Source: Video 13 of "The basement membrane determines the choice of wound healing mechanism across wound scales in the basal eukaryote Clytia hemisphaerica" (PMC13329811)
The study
The authors make wounds of different types and sizes in the single layer of large, flat epithelial cells (about 50 µm across) on top of the bell of live, transparent medusae, and film how the cells respond. A basement membrane lies under the layer. The medusa has no blood vessels or migratory fibroblasts.

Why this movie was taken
It is an example of a site where a dead cell lies in the layer and covers the basement membrane. No inhibitor is mentioned for it. It is a single-panel, label-free DIC view in grey, so brightness shows relief and optical gradients, not a marker. Images were taken every 11 s and play at 7 frames per second; 188 frames would be about 34 min. No clock or scale bar is visible in the first and last frames. The paper does not mark the dead cell in this file; it is presumably the outlined object near the centre of the first frame. How it died and the time since wounding are not stated.

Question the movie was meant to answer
What happens over time to the dead cell and to the epithelium around it?

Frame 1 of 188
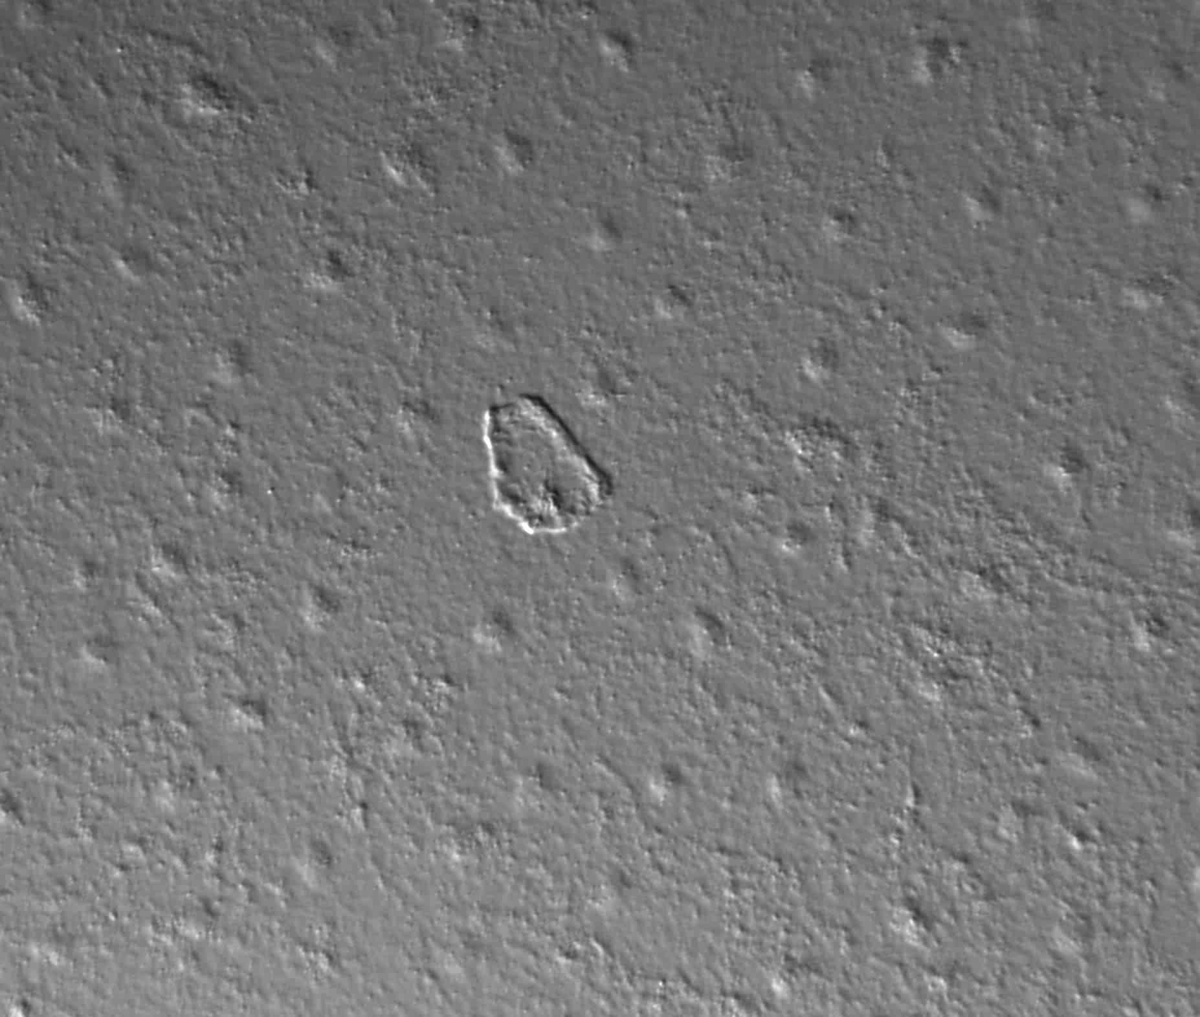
This is a living epithelium one cell thick: large, flat cells joined edge to edge over a basement membrane, sealing the top of the medusa's bell. With no blood vessels or migratory fibroblasts to help, the layer must repair itself. In earlier work on Clytia, cells at a gap's edge crawled across exposed matrix with thin lamellipodia, and a contractile actomyosin cable could also draw the margin in. Here a dead cell still covers the matrix, so the movie probes what the neighbours do when the surface they would normally crawl on is blocked.

The layer is otherwise continuous. Low, regularly spaced bumps are probably nuclei, roughly one per cell, and the living cells are so thin and tightly apposed that their borders barely register in DIC. The presumed dead cell has lost that smooth continuity: its angular outline fills about one cell's place, its border is a sharp optical step, and its interior is coarse and lumpy, most so at its broader end, as expected of collapsed cytoplasm and perhaps a condensed nucleus. DIC shading alone cannot say whether it sits above or below its neighbours. They show no clear lamellipodia over it and no obvious stretching toward it, so any response is either not yet visible or has not begun.

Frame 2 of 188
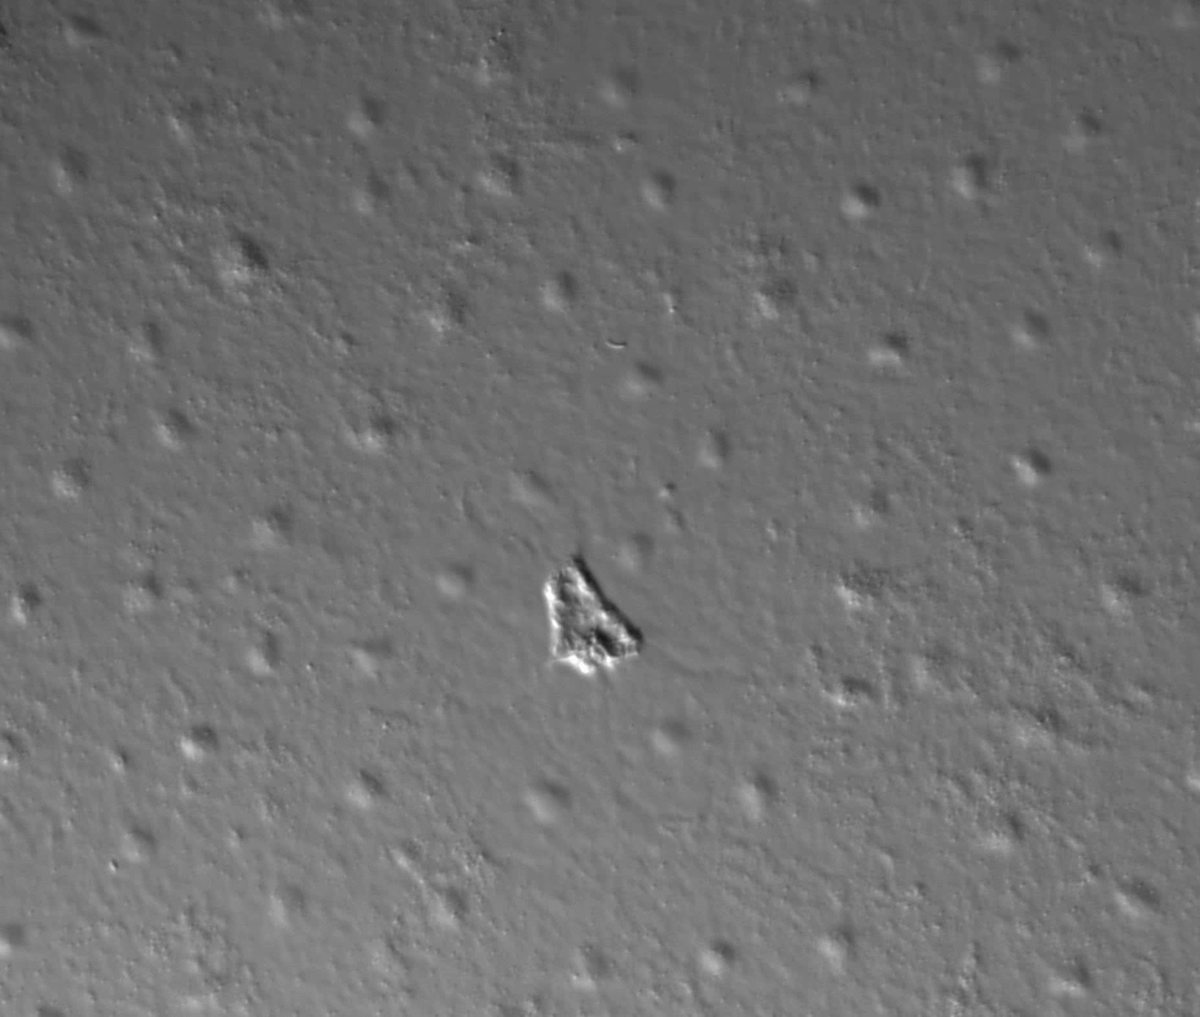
The dead cell now occupies less of the layer: its exposed outline has narrowed from a broad polygon to a rough triangle, losing perhaps a third or more of its area, and its contents look coarser and higher in relief. Either the corpse has contracted or crumpled, or the neighbours have advanced over or under its margin; both may be happening, and DIC cannot separate them. Nearby nuclei keep almost the same spacing across the site, so wholesale drawing-in of neighbouring cell bodies is not evident, and local change at the cell edges is more likely. I still see no distinct lamellipodium.

Faint lines now run outward from its broad base and one corner, possibly living cell borders or tension folds. The corpse and surrounding nuclei shifted together, so that displacement is not migration. Such a jump, with changed focus, suggests a pause or repositioning between these frames, so 11 s is not a safe basis for a rate.

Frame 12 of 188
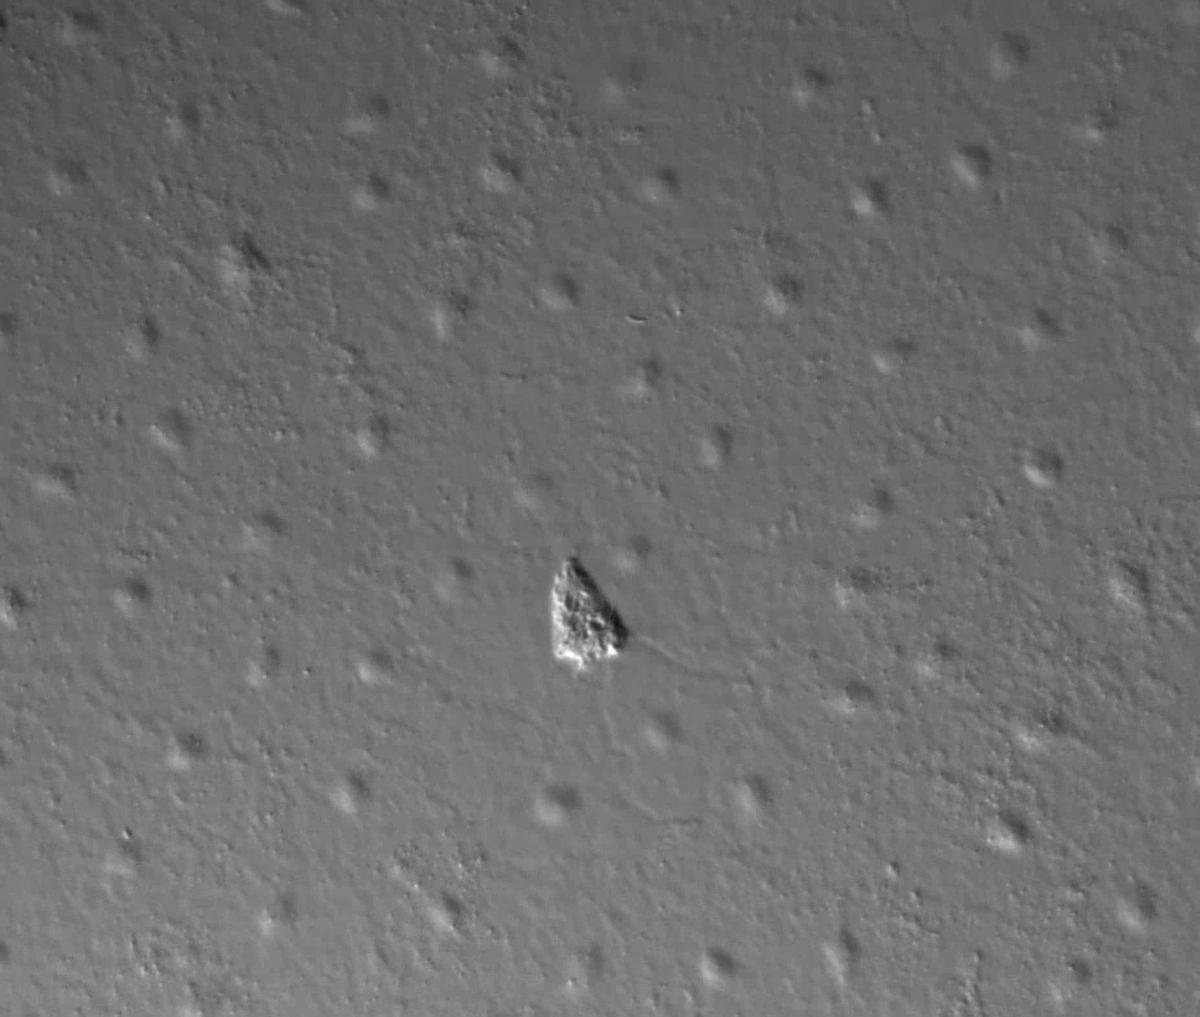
The dead cell's exposed footprint is still shrinking, now in small steps. Over these ten frames, nominally just under two minutes, its broad base narrows by about a fifth while its length barely changes. Most of the loss is at one basal corner, which draws inward, while the opposite flank straightens. Inside, the rubble looks more evenly packed, as if the same remains were being squeezed into less space.

The line running from that retreating corner is now clearer and meets its tip. This favours a border between two living neighbours over a tension fold, since it is gently wavy rather than taut. Those neighbours are probably extending their shared contact as the corner gives way, closing the layer behind it. The straightened edges would fit a contractile margin pulling on the corpse, but a corpse shrinking by itself with neighbours attached could look similar. No lamellipodium is resolved, and the surrounding nuclei show no consistent convergence, so the response still appears confined to the cell margins.

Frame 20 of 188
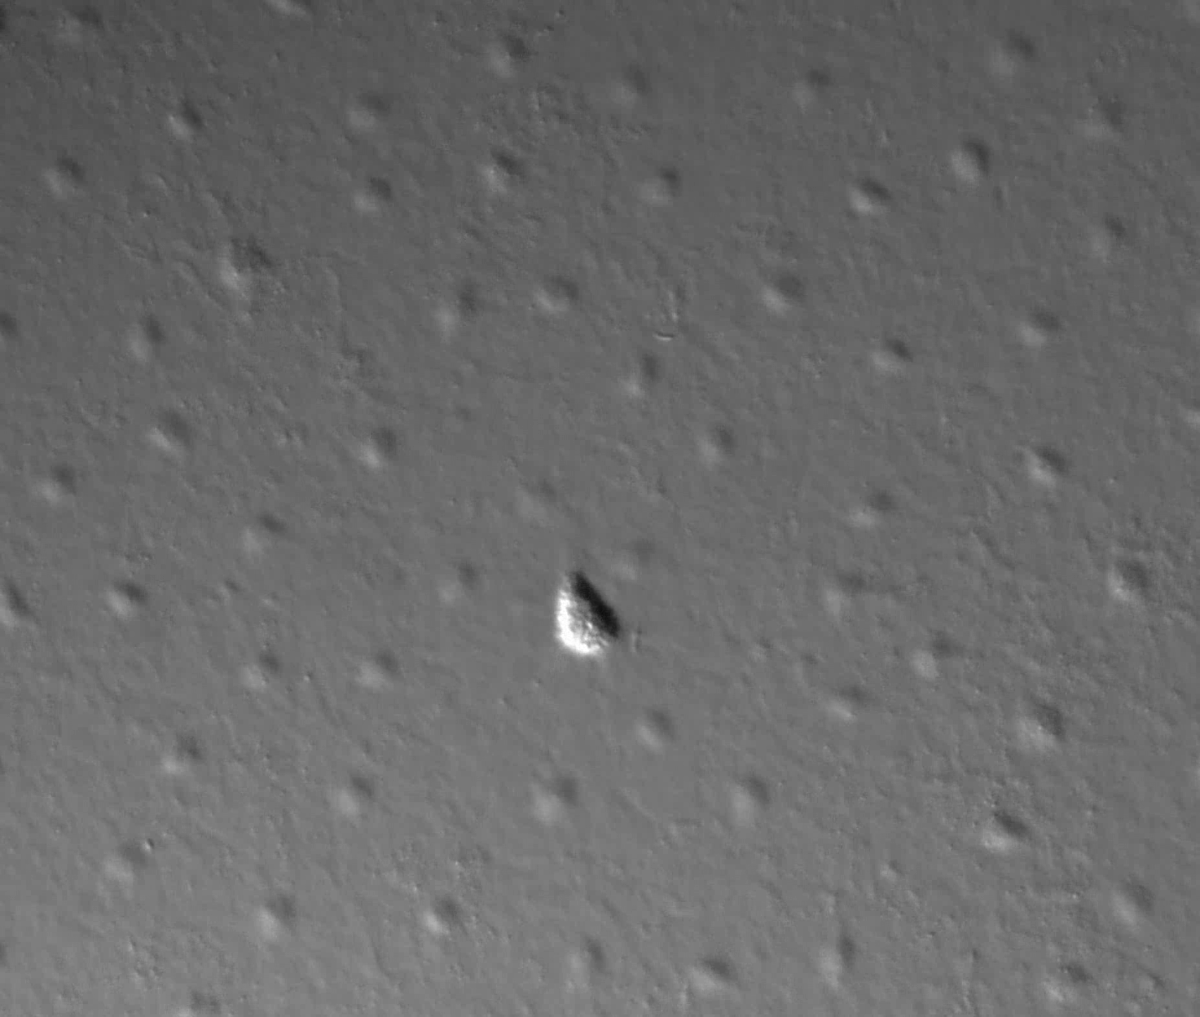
The dead cell is being gathered in from all sides while the living cells around it begin to draw together, and its remains are probably piling up into a thicker mound. Over these eight frames, nominally about 90 seconds, its exposed area falls by roughly another quarter. Unlike before, its length shortens clearly too: the pointed end pulls in, and the ragged base becomes a smooth curve. Broad, steep shading replaces much of the rubble, as expected if the same material is squeezed into a smaller footprint and rises, although a drifting focus also smooths texture and hides the neighbours' borders.

Nuclei facing each other across the site now come closer, by about 2% for a typical pair and 6% for one close pair, while nuclei elsewhere keep their spacing. Collapse of the corpse alone would not draw in cell bodies unless they stayed attached to it, so contraction in the neighbours is a good candidate, perhaps beginning to lift the corpse off the matrix. In other epithelia, neighbours expel dying cells with an actomyosin purse string, sometimes with basal lamellipodia (PMC7810754). A tiny streak beside the retreating corner could be a fold or debris; no lamellipodium is resolved.

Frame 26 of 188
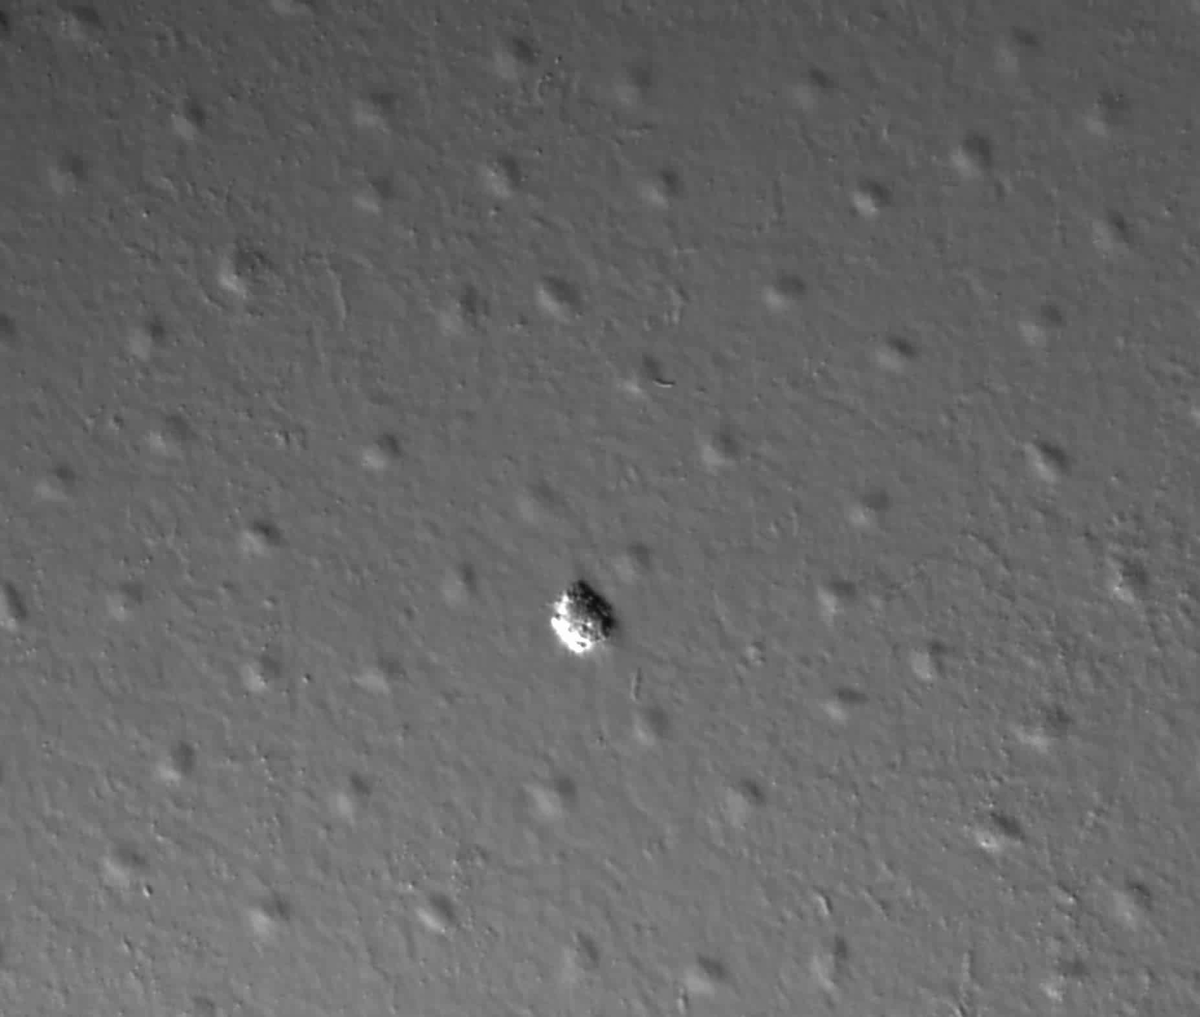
The dead cell rounds up, which suggests that its remains have largely let go of the corners that pinned them. Over about a minute the pointed end pulls in and the basal corner nearly disappears, while the once straight flank bows outward. The footprint also loses perhaps a sixth, nearly all of it in the first half of the interval, and then stops shrinking, although the blur at the start makes the exact loss uncertain.

The nuclei facing each other across the site draw a little closer again, by about 1% for a typical pair and 3% for one close pair, so the neighbours are still being pulled in as the corpse rounds. A contracting ring in those neighbours squeezing it free would explain both; collapse of a corpse still attached to its neighbours is the alternative. The knobbly surface fits a compact heap of debris perhaps rising above the layer, though sharper focus also restores the grain.

The small streak lengthens and travels steadily away from the corpse into the neighbouring cell's territory, so it is not a leading edge closing the site. It may be a membrane fold or loose material; similar streaks occur far from the corpse, so a link to repair is uncertain.

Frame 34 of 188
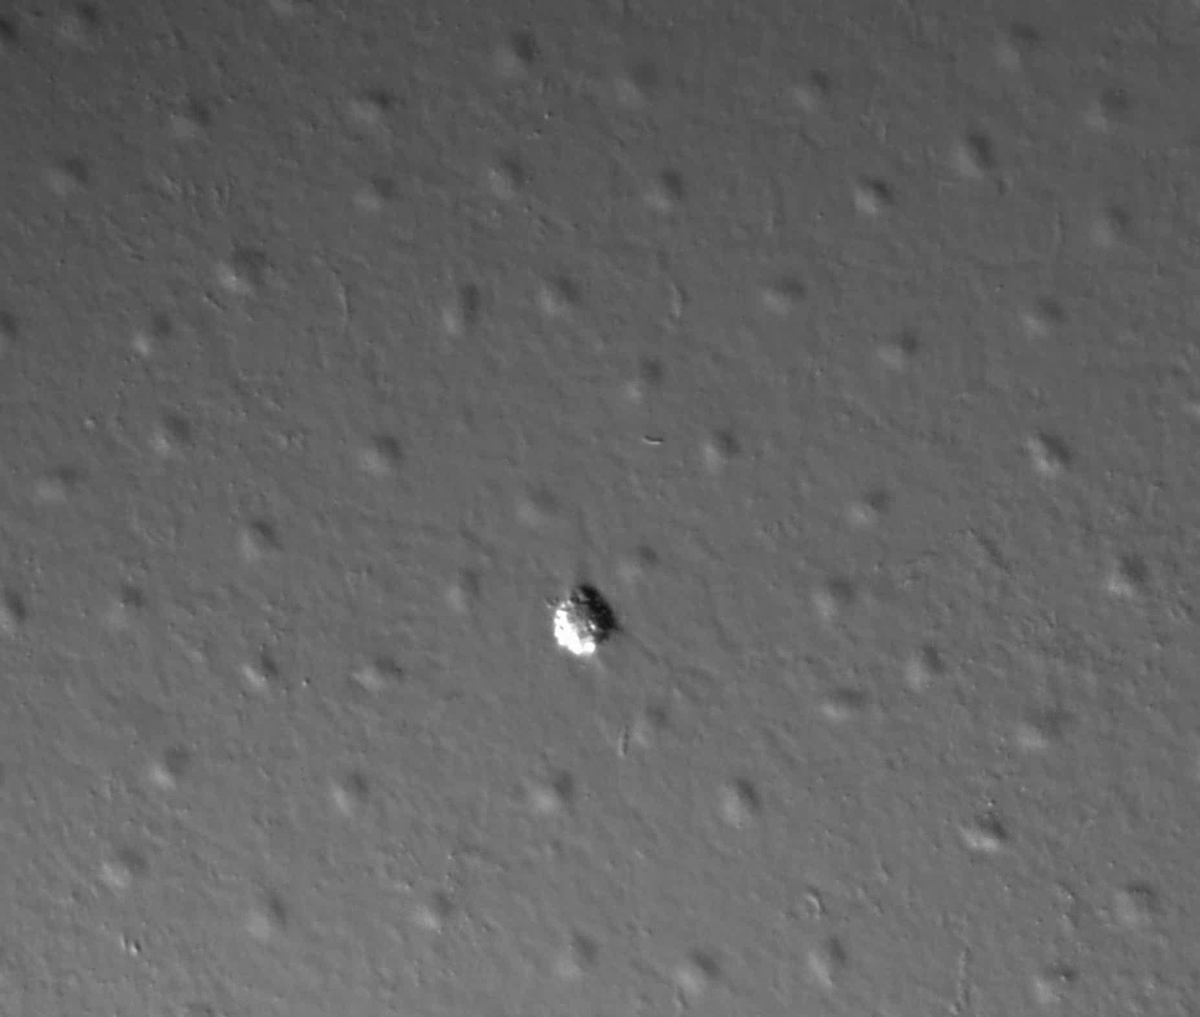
The dead cell has stopped shrinking and now sits as a compact, roughly round heap, while the neighbours are still drawn in slightly. Over about 90 seconds its footprint changes little. The remaining blunt end rounds off slightly, and steep shading spreads over its flanks, which suggests a mound standing in relief, although drifting focus alters the same shading. The corpse may have packed about as tightly as it can, or a contracting margin may be meeting resistance.

A border probably shared by two neighbours now runs into a small point on the corpse's edge, so at least one contact probably persists there. Nuclei facing each other across the site come another 2 to 3% closer, while the spacing elsewhere does not shorten. Since the corpse itself is no longer shrinking, this inward pull is better explained by the living cells than by collapse of the corpse. No lamellipodium is visible.

The small streak keeps moving away from the corpse, while a second travels in a similar direction at similar speed but starts on the opposite side. That shared course argues against their being edges closing on this site; their identity remains unclear.

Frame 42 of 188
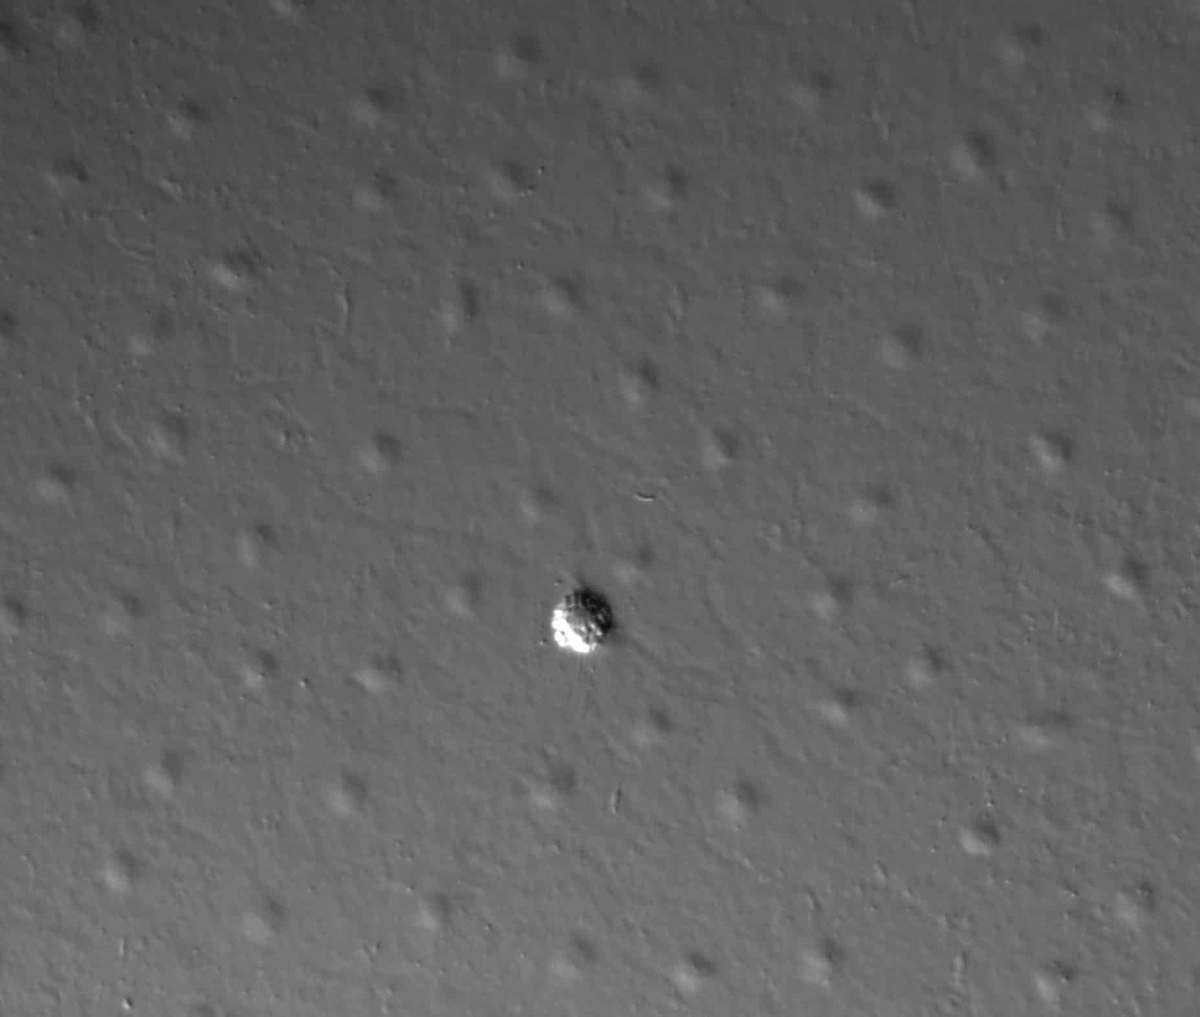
The dead cell holds as a nearly circular heap, so the forces on its rim now look nearly even. Over about 90 seconds its footprint, length and width hardly change, and the small point where a neighbours' border met it blunts into the outline. That border still leads up to the corpse, so contact may persist without visibly distorting its edge. Even tension from a surrounding contractile margin would produce this shape, but so would a loosened, self-contracting corpse. Nuclei facing each other across the site have stopped coming closer, so the drawing-in of the neighbours has paused too.

Faint lines fan out from one side and may be folds in the neighbours as they gather around it. A few specks beside the rim could be debris shed from the corpse, although sharper focus may simply reveal them. No lamellipodium is resolved.

The two streaks keep travelling in parallel at similar speeds, one now nearing the corpse's side of the layer as the other recedes, which further weakens any link to closure.

